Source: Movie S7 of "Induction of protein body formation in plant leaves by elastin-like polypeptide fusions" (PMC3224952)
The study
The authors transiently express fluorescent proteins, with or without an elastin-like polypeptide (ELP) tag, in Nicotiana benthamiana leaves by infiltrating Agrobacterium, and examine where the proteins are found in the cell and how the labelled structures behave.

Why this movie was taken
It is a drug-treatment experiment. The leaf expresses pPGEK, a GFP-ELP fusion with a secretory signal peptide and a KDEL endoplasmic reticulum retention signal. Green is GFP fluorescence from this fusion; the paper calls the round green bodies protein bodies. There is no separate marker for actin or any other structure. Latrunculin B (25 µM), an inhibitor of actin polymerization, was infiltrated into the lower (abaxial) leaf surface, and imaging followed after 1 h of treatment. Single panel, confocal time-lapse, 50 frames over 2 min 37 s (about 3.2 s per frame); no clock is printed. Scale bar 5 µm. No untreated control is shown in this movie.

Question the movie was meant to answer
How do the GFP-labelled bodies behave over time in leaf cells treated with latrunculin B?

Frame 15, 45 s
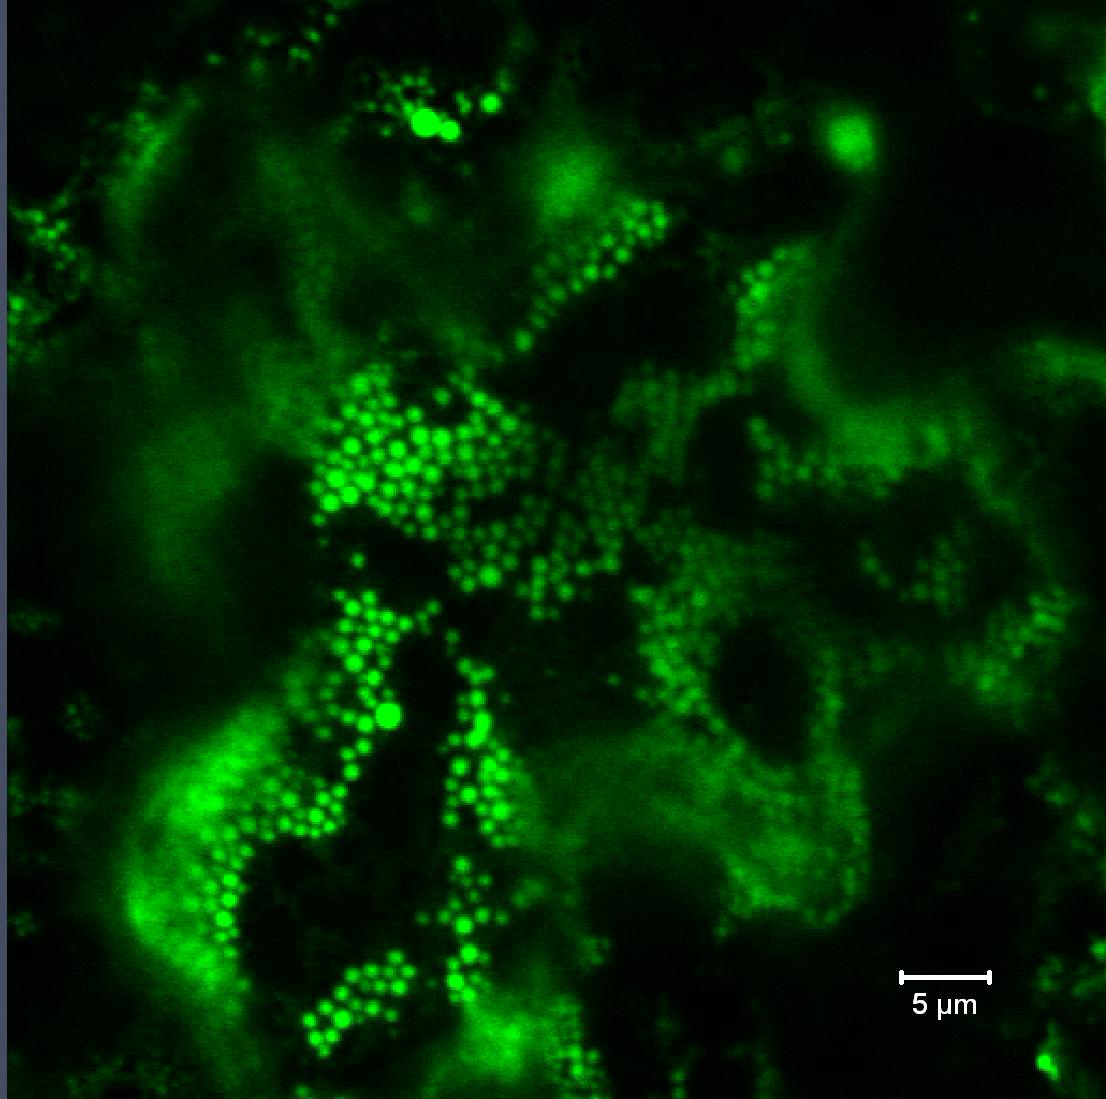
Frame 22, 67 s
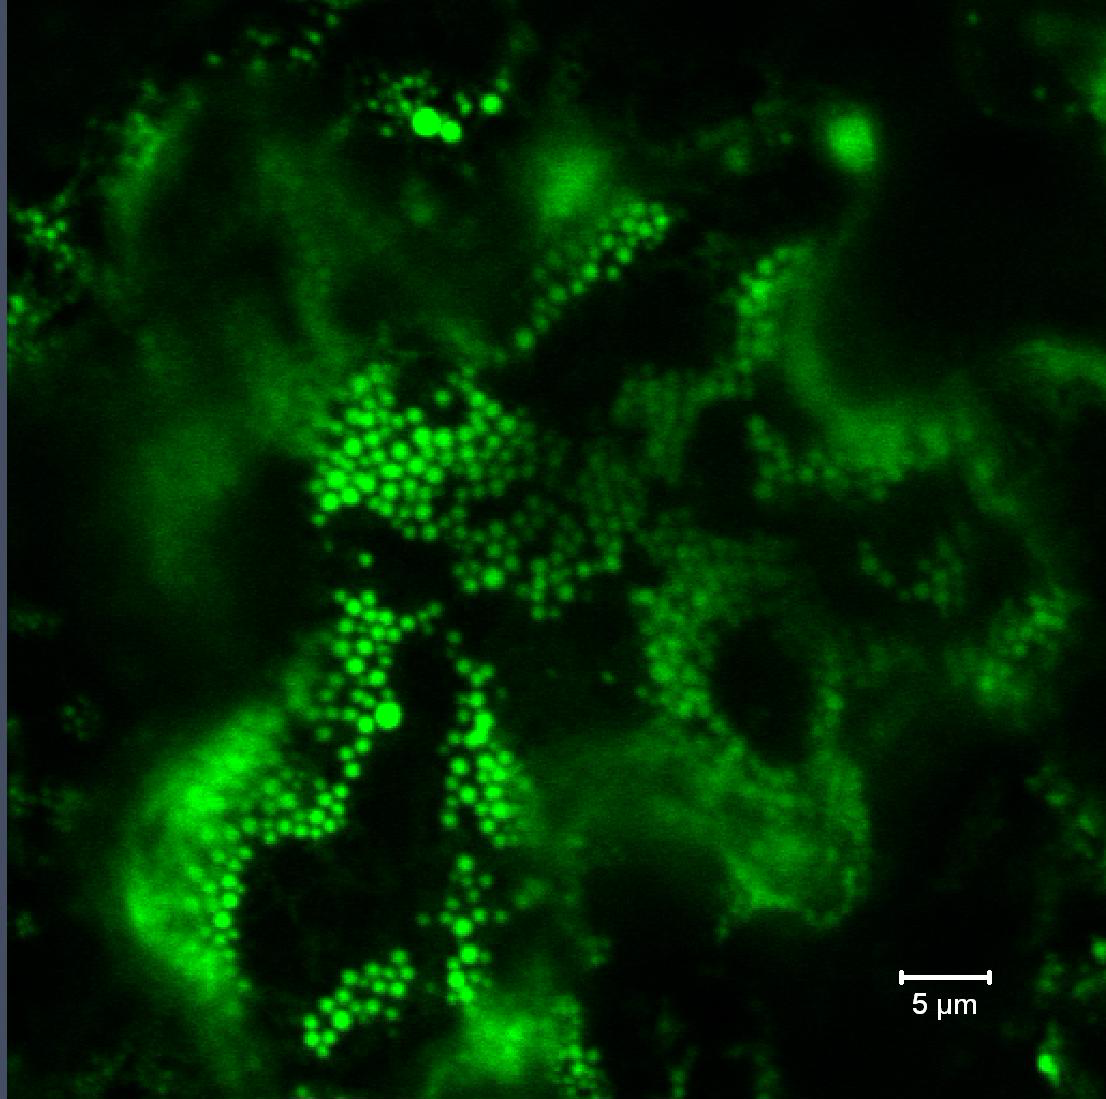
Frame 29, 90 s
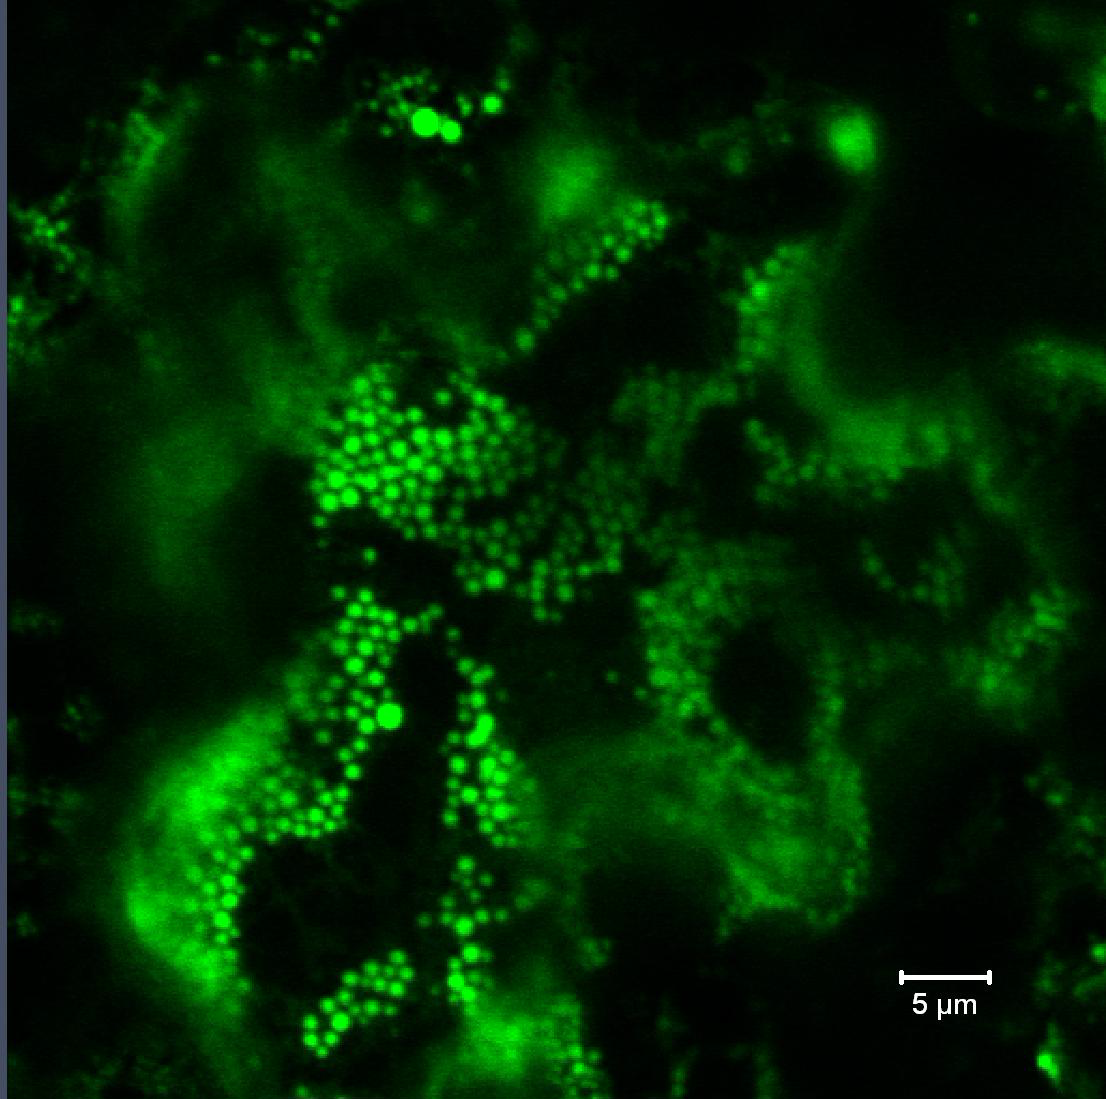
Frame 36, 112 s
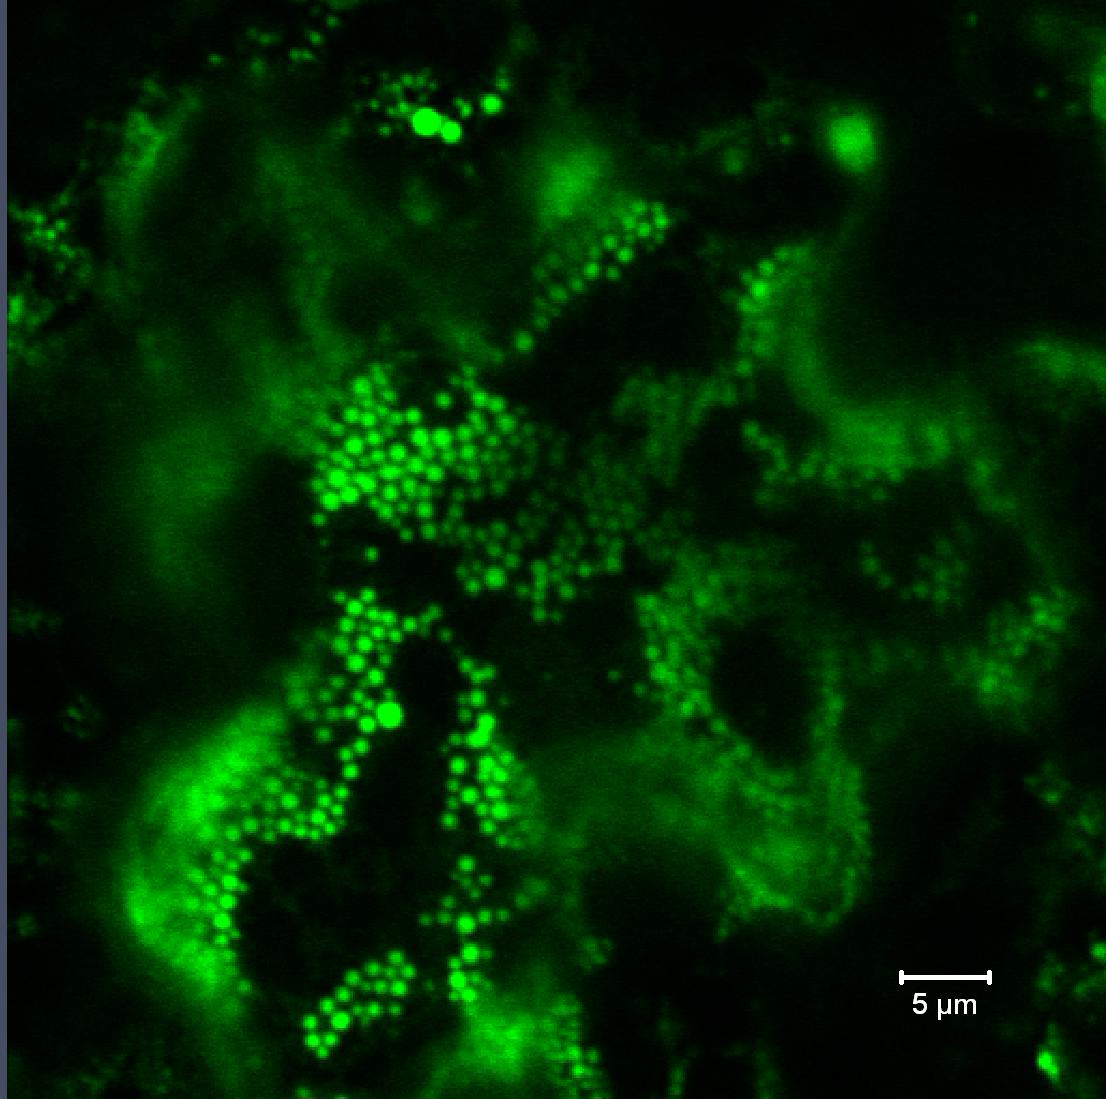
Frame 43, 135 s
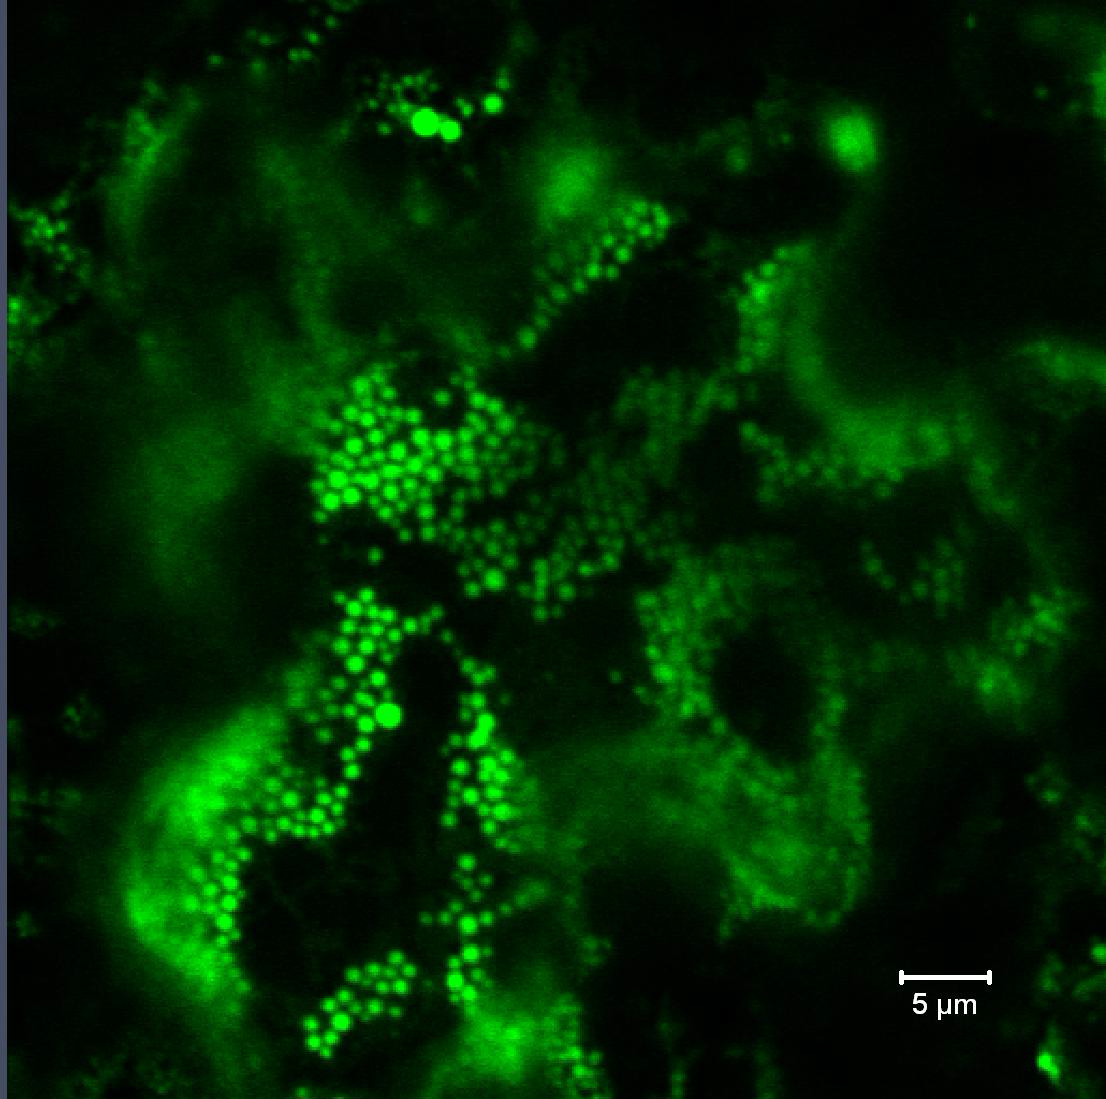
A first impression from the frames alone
The lone body rests, starts abruptly, then creeps one way with decreasing speed, which looks more like mechanical relaxation than random wandering. Frames: the body holds its place until about 45 s. It then creeps along the gap, fastest between about 48 and 90 s, and slows until the end, with about 1.1 µm net displacement. Across the sheets it hardly steps back along the gap, although it makes a small sideways dip near 51-61 s. The notes favour confined, irregular motion. A late onset, consistent direction and decaying speed would also fit release of a tether followed by viscoelastic recoil of ER membrane or a cytoplasmic strand. Inference: stored tension or a residual weak pull may remain in the drug-treated cell. This is one body, so chance persistence is possible.

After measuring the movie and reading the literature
One protein body creeps despite blocked actin
In one movie of leaf cells treated with an actin-blocking drug, 1 of 223 tracked protein bodies starts to creep at about 43 s, moves about 1 µm one way and slows, but does not stop, after about 79 s, and the movie cannot tell whether a released tether, a shifting surrounding or a leftover pull moves it.

The cause of this movement cannot be tested here: no ER, vacuole or actin marker was imaged, there is no depth series, and only one latrunculin movie exists. What can be tested is the movement itself, and it is real.

In the treated leaf, one protein body sits almost alone in a dark gap between two packed rafts. It creeps at 0.002 µm/s until about 43 s, moves at 0.016 µm/s until about 79 s, then continues at 0.005 µm/s. It is the only one of 223 tracked bodies to move more than 1 µm, and the most persistent. Frame-wide drift in the fast phase is about 25 times slower. The body was picked because it moved, and the p values are not corrected for that.

The description needs two changes. The body is not fully at rest beforehand, and it does not decelerate to a stop: speed is equal at 80-112 s and 112-157 s. Two constant speeds, or recoil plus steady drift, fit better than pure recoil.

Is it recoil of a released tether? I looked for a shared cause in the neighbours. On the far rim of the gap, 5 of 10 bodies shift at least 0.1 µm the same way during the fast phase, against 11 of 212 elsewhere, and the facing body moves 0.63 µm in all. That suggests a small region shifted. Other measurements go against it. None of the 12 bodies nearest the lone body shifts that far; only 4 of 10 rim bodies keep their shift; the facing body's velocity no longer follows after the first half (correlation -0.04); and with trends removed its match is ordinary, rank 21 of 222. I therefore hold a local shift (30%), a residual pull (25%) and a tether release (25%) as nearly equal.

A second body moved 0.79 µm with a later fast phase, so slow movement under the drug is rare but not unique. The same analysis finds abundant directed motion in untreated S4 (84 of 196) and S5 (92 of 150), and none in the myosin-tail movie S8 (0 of 86).

The paper says all translational movement was prevented and, in the passages read, does not mention this body; Figure 5 shows no drug data. The nearest paper opened proposes that leaf protein bodies move with the ER, and small ER oscillations after latrunculin are known. What remains new is one measured episode in one field, a modest lead without a mechanism.

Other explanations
1. Residual active pull, from remaining actin or another motor (about 25%). For: untreated bodies show such bursts; 0 of 12 nearest neighbours move with the body; a second body (424,757) moves 0.79 µm, fastest at 80-119 s. Against: the body is slow compared with the fastest S4 bodies (0.08 µm/s), though it equals their median 35 s maximum (0.016-0.018); actin loss is not imaged. 
2. Tether release with viscoelastic recoil (about 25%). For: abrupt onset, one direction, slowing, independence from nearest neighbours; exponential beats constant drift after 45 s (BIC -246 vs -177). Against: two constant speeds (-258) or exponential plus drift (-254) beat it; trained to 115 s it predicts 0.91 µm where 1.00-1.07 is seen; creep before onset; no resolved tubule. Recoil on top of a steady creep remains open. 
3. Chance persistence or a loose body diffusing (about 15%). For: chosen after viewing; uncorrected p values. Against: rank 1 of 223 by net path and exponent. 
4. Focus change, drift or sample compression (about 5%). For: dimming to 0.78. Against: median drift in the fast phase 0.0006 against 0.0158 µm/s.

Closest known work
Nearest: PMC4876836 (opened, keyword passages). Same: leaf protein bodies, 25 µM latrunculin B, 1 h; it says the drug eliminates Zera body movement, and proposes that bodies stay in and move with the ER. Differs: no residual one-way creep in the passages read. 
PMC7094074 (opened): small ER oscillations persist after latrunculin B. Differs: oscillation, not a 1 µm one-way episode. 
PMC13680970 (opened): indirect and hydrodynamic organelle motion in N. benthamiana. Differs: no latrunculin case in the passages returned. 
PMC5853478 (opened): optical trapping of Golgi bodies after latrunculin to probe ER tethers. Differs: imposed force. 
PMC5853952, PMC4033215, PMC11494354 were seen in search only. 
Left as new: one measured episode, with onset and speeds, in 1 of 223 bodies under the drug; not a mechanism.

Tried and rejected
Frame-wide drift: rejected. Constant drift: rejected by fit. Pure exponential decay to rest: disfavoured. Body and facing rim moving as one throughout: rejected, since velocity correlation is -0.04 in the second half and detrended correlation ranks 21 of 222. Bodies around the lone body carried with it: 0 of 12. My earlier use of the 0.97 position correlation as strong evidence: withdrawn, because shared trends inflate it. Void area and centroid: threshold-dependent, not used; two edge measurements failed; the 'left edge' is the body itself. High-exponent tracks near y=1010, x=921-974 are the scale-bar label, moving only through drift subtraction. Spliced or repeated frames: none seen, frame differences are uniform.

